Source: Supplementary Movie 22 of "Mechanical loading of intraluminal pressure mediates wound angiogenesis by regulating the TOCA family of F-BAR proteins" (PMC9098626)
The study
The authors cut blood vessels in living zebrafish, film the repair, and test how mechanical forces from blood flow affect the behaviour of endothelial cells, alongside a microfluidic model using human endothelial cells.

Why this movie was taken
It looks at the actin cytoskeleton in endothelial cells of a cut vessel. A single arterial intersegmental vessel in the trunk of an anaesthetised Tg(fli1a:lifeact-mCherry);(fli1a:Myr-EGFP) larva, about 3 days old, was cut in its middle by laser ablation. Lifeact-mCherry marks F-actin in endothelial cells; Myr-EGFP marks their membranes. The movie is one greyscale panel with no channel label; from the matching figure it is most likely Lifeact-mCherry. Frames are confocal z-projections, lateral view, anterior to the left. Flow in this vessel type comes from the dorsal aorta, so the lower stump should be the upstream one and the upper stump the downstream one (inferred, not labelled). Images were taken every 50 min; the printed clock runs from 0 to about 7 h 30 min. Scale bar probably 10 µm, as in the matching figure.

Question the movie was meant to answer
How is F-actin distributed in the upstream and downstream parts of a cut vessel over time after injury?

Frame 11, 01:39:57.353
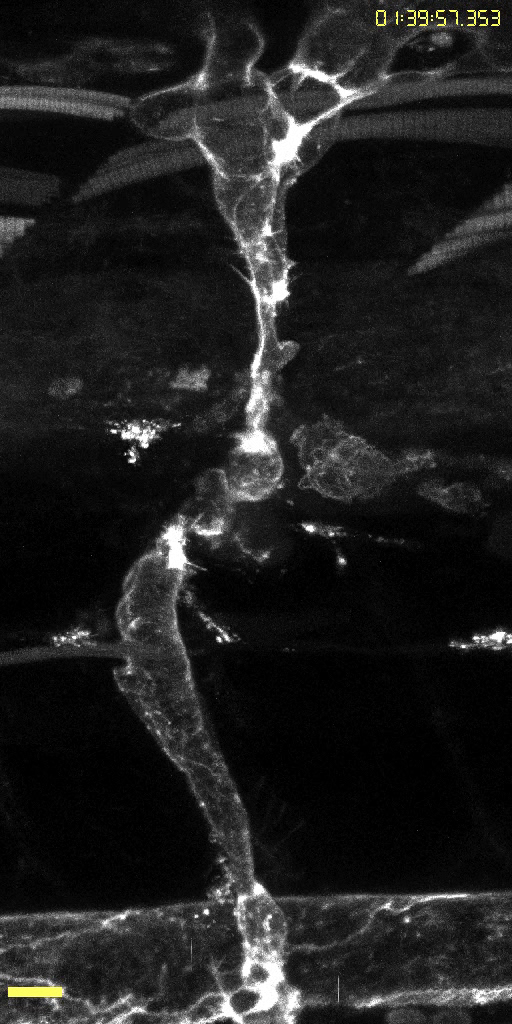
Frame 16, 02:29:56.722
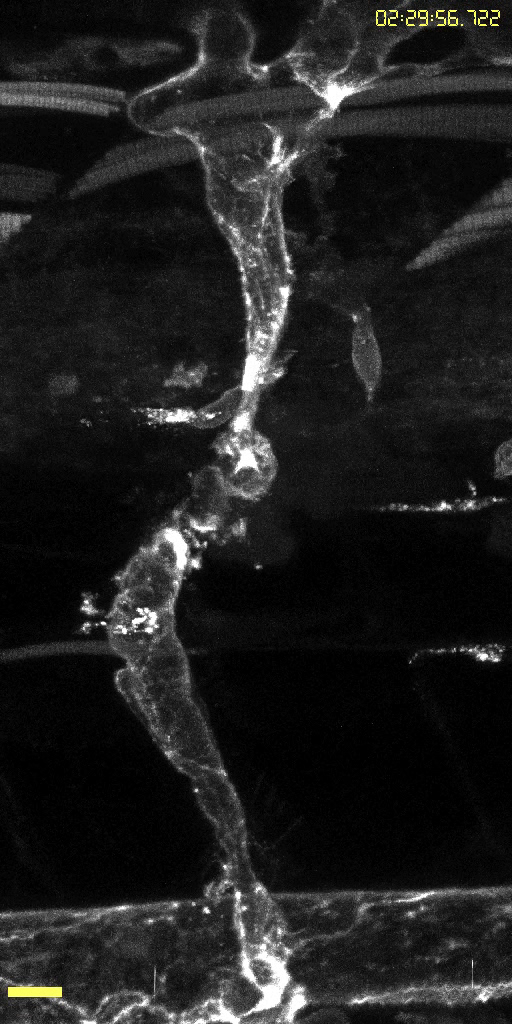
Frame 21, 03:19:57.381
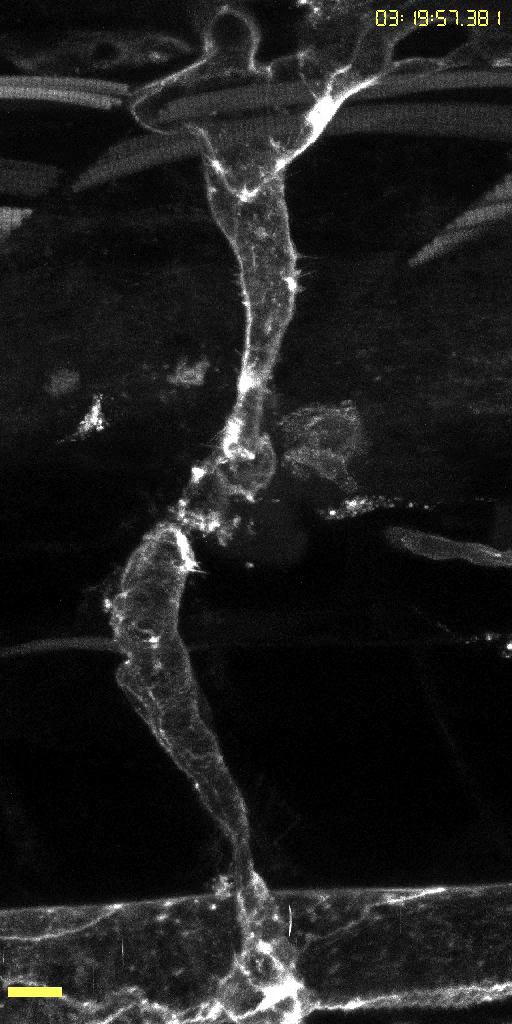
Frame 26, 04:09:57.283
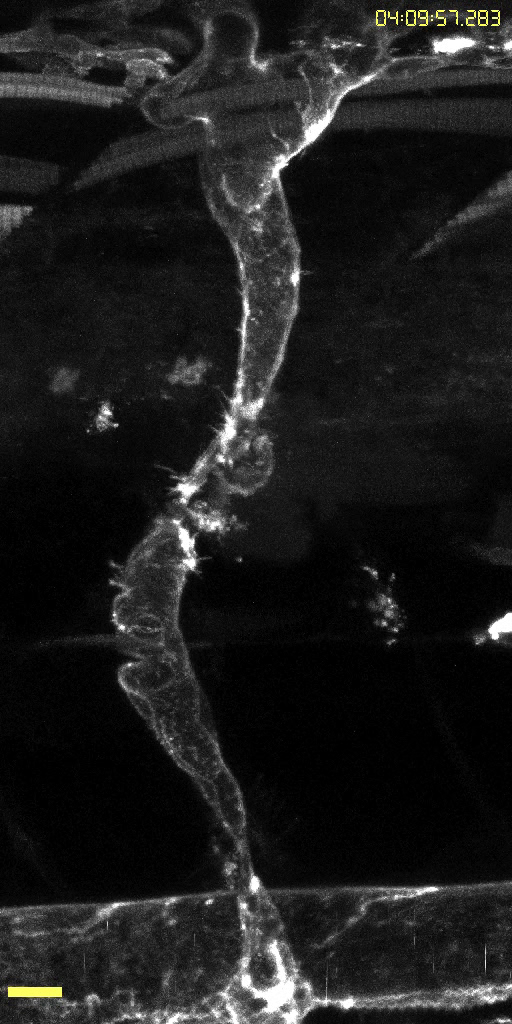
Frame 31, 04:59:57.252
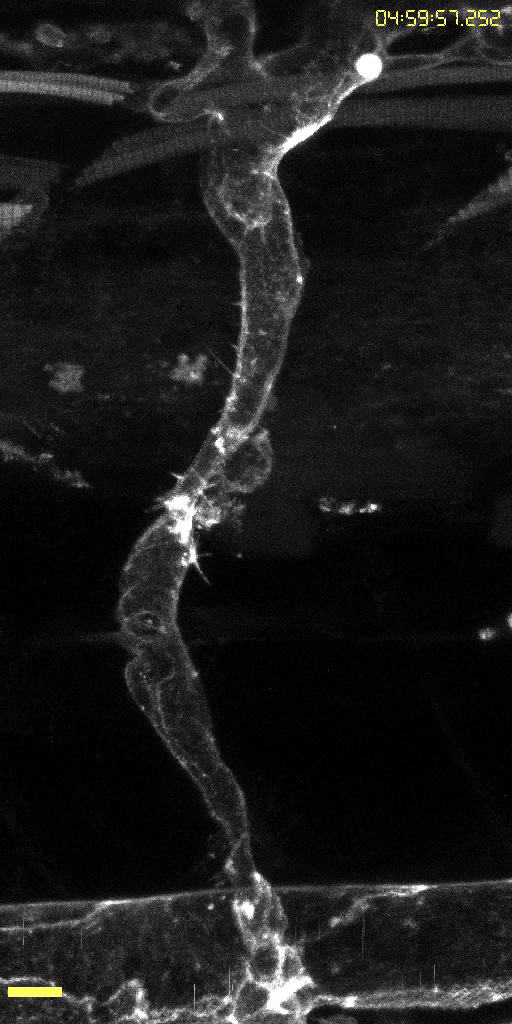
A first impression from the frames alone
The downstream stump widens progressively before it reconnects to the upstream stump. Seen: two separated walls around a darker core extend further toward the wound in successive frames. By 4 h 10 min the downstream segment is a wide tube almost to the remnant, although the stumps do not appear joined until about 5 h. Dense actin along it gives way to thin cortical signal as it widens, while its front keeps spikes and keeps advancing. Inference: the downstream side may be inflated through the dorsal vessel by neighbouring segments, so it need not be unloaded. Together with the narrow upstream neck, the load difference between the sides might shrink or even reverse during repair. It would also mean that a stump with an inflated trunk can still migrate if its tip is solid. Cell spreading or lumen growth without pressure could also widen it.

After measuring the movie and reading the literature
Downstream stump can hollow and widen before rejoining
In three of five filmed repairs of cut zebrafish vessels, the downstream stump clearly opened into a wider tube while its tip was still separate from the other stump; whether blood pressure from the dorsal vessel does this was not tested.

No pressure was measured and no tracer was followed through the widening, so the cause of what follows is untested. What is seen is a change of shape.

When an arterial intersegmental vessel is cut, the paper treats the dorsal, downstream stump as spared from high pressure. The first reader noticed that this stump nevertheless becomes a tube before the gap closes. In this movie that is correct. There are ten distinct images. At fixed heights the stump grows from about 6 to 12 um (y=260) and from about 5 to 12 um (y=300), while its bright core becomes darker than its walls. Between frames 11 and 21, with the tip stalled at the remnant, width about 22 um behind it rose from 4.0 to 8.4 um, so this is more than a taper sliding past. Pre-contact timing is secure only to frame 21. The upstream neck thinned from 8.9 to 6.1 um by frame 41, then was 8.8 um in the last image.

Counting the main movie, clear pre-contact widening occurs in 3 of 5 repair movies. Movie 5 shows it strongly, though with swellings that come and go. Movie 20 shows it distally, while rows near the dorsal vessel narrow, which is awkward for simple inflation. Movie 25 is partial: its distal half widens only around contact. Movie 21, viewed only, shows no clear change.

Is the dark core a lumen? The paper's Qdot images answer for other larvae. In 1 of 3 downstream stumps the tracer runs nearly to the tip (Supplementary Fig. 4b); in the other 2 it lies mainly at the base (Fig. 2a, Supplementary Fig. 4c). A long downstream lumen open to the dorsal vessel is therefore possible but was not usual in those snapshots. Such a lumen should share the dorsal vessel's pressure, but this is inference. Flow arrest caused no significant downstream change; it was measured 10 um from the tip, so the trunk remains untested. Cell rearrangement without pressure is a serious rival.

The paper partly contains this: Fig. 3e plots a stump thin at the tip and wide by 30-40 um. Growth over time was not found in the passages and figures opened; Fig. 1d, Fig. 10 and Supplementary Fig. 12e were not opened. The source also notes that flow drives lumen expansion in developmental sprouts, so this is a new case of a known kind. A tracer time-lapse through closure, with trunk diameter measured during flow arrest, would settle the cause.

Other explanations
1) Pressure-independent hollowing, spreading or rearrangement of endothelial cells. About 0.35. For: the bright strand resolves into cell outlines and a U-shaped actin border moves down inside the tube at f21-f46; 2 of 3 tracer stumps filled only at the base; no significant flow-arrest effect. Against: 1 of 3 tracer stumps has a long connected lumen.
2) Reopening of a collapsed or constricted old lumen. Likely contributor (about 0.4, not exclusive). For: at f1 the stump is tapered and bright. Against as sole cause: segments absent at f1 (y>=320) also hollow.
3) Taper sliding down as the tip advances. Contributes before f11 and may contribute in Movies 5 and 20; excluded as sole cause for f11-f21 of the main movie only.
4) Filling from the upstream side, through the remnant or an unseen early contact. About 0.1 for f6-f21, likely for the last frames. Movie 25 favours this for its distal half (frames 56-66).
5) Imaging artefact. Below 0.05: dimming would reduce threshold width, and the upstream neck narrows in the same images.

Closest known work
The only paper opened is the source, PMC9098626 (keyword passages and figures). Same: downstream stump narrow at tip and wide behind it, tracer entry of variable depth, flow-arrest test at the tip. Left as new: time-resolved widening of the downstream trunk before contact, and the point that the tip-only measurements do not test the trunk. The source itself cites earlier work that blood flow drives lumen expansion of elongating developmental sprouts (Gebala et al. 2016; not returned by search, not opened): same kind of process in another context.
Not opened, judged from titles and abstract openings only: PMC7603353 (Marcksl1, haemodynamic force and vessel diameter, development); PMC11841990 (hydrostatic pressure in tip-cell migration, intracellular); PMC8175085 (Erk in regenerating zebrafish vessels); PMC8380458 (Rasip1, anastomosis and lumen); PMC8977097 (Svep1, flow and anastomosis). Six searches returned nothing recognisable as pre-contact downstream-stump widening; this is a weak negative, since search covers titles and abstracts only.

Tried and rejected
Sliding taper as sole cause: rejected for f11-f21 of the main movie; not tested in the others. Load reversal: looked for, not shown; diameter is not pressure.
Results against the reading: Movie 21 no clear change (viewed only). Movie 25 distal rows stay 16-17 px until frame 54 at y=235, and widen to 32 px by frame 66, after the stumps meet. Movie 20 widens only distally (relative units, row 240: 0.7, 0.8, 1.1 at frames 18, 30, 38; row 210: 0.8, 0.9, 1.2), while rows near the dorsal end narrow (row 90: 1.4 at f1 to 1.0 at f38), which does not look like simple inflation from the dorsal vessel. Movie 5 is not monotonic: row 206 is 11.4 um at f14, 5.7 at f22 and 11.0 at f32; these may be transient swellings or cell shape. 2 of 3 Qdot stumps filled mainly at the base. Flow arrest: no significant downstream change.
Technical: first width measure was noisy and replaced by perpendicular profiles; a check script failed and was rerun as; Movie 20 scale bar was mis-detected, so its widths are relative; single-row mask failures at f41-f46 ignored.

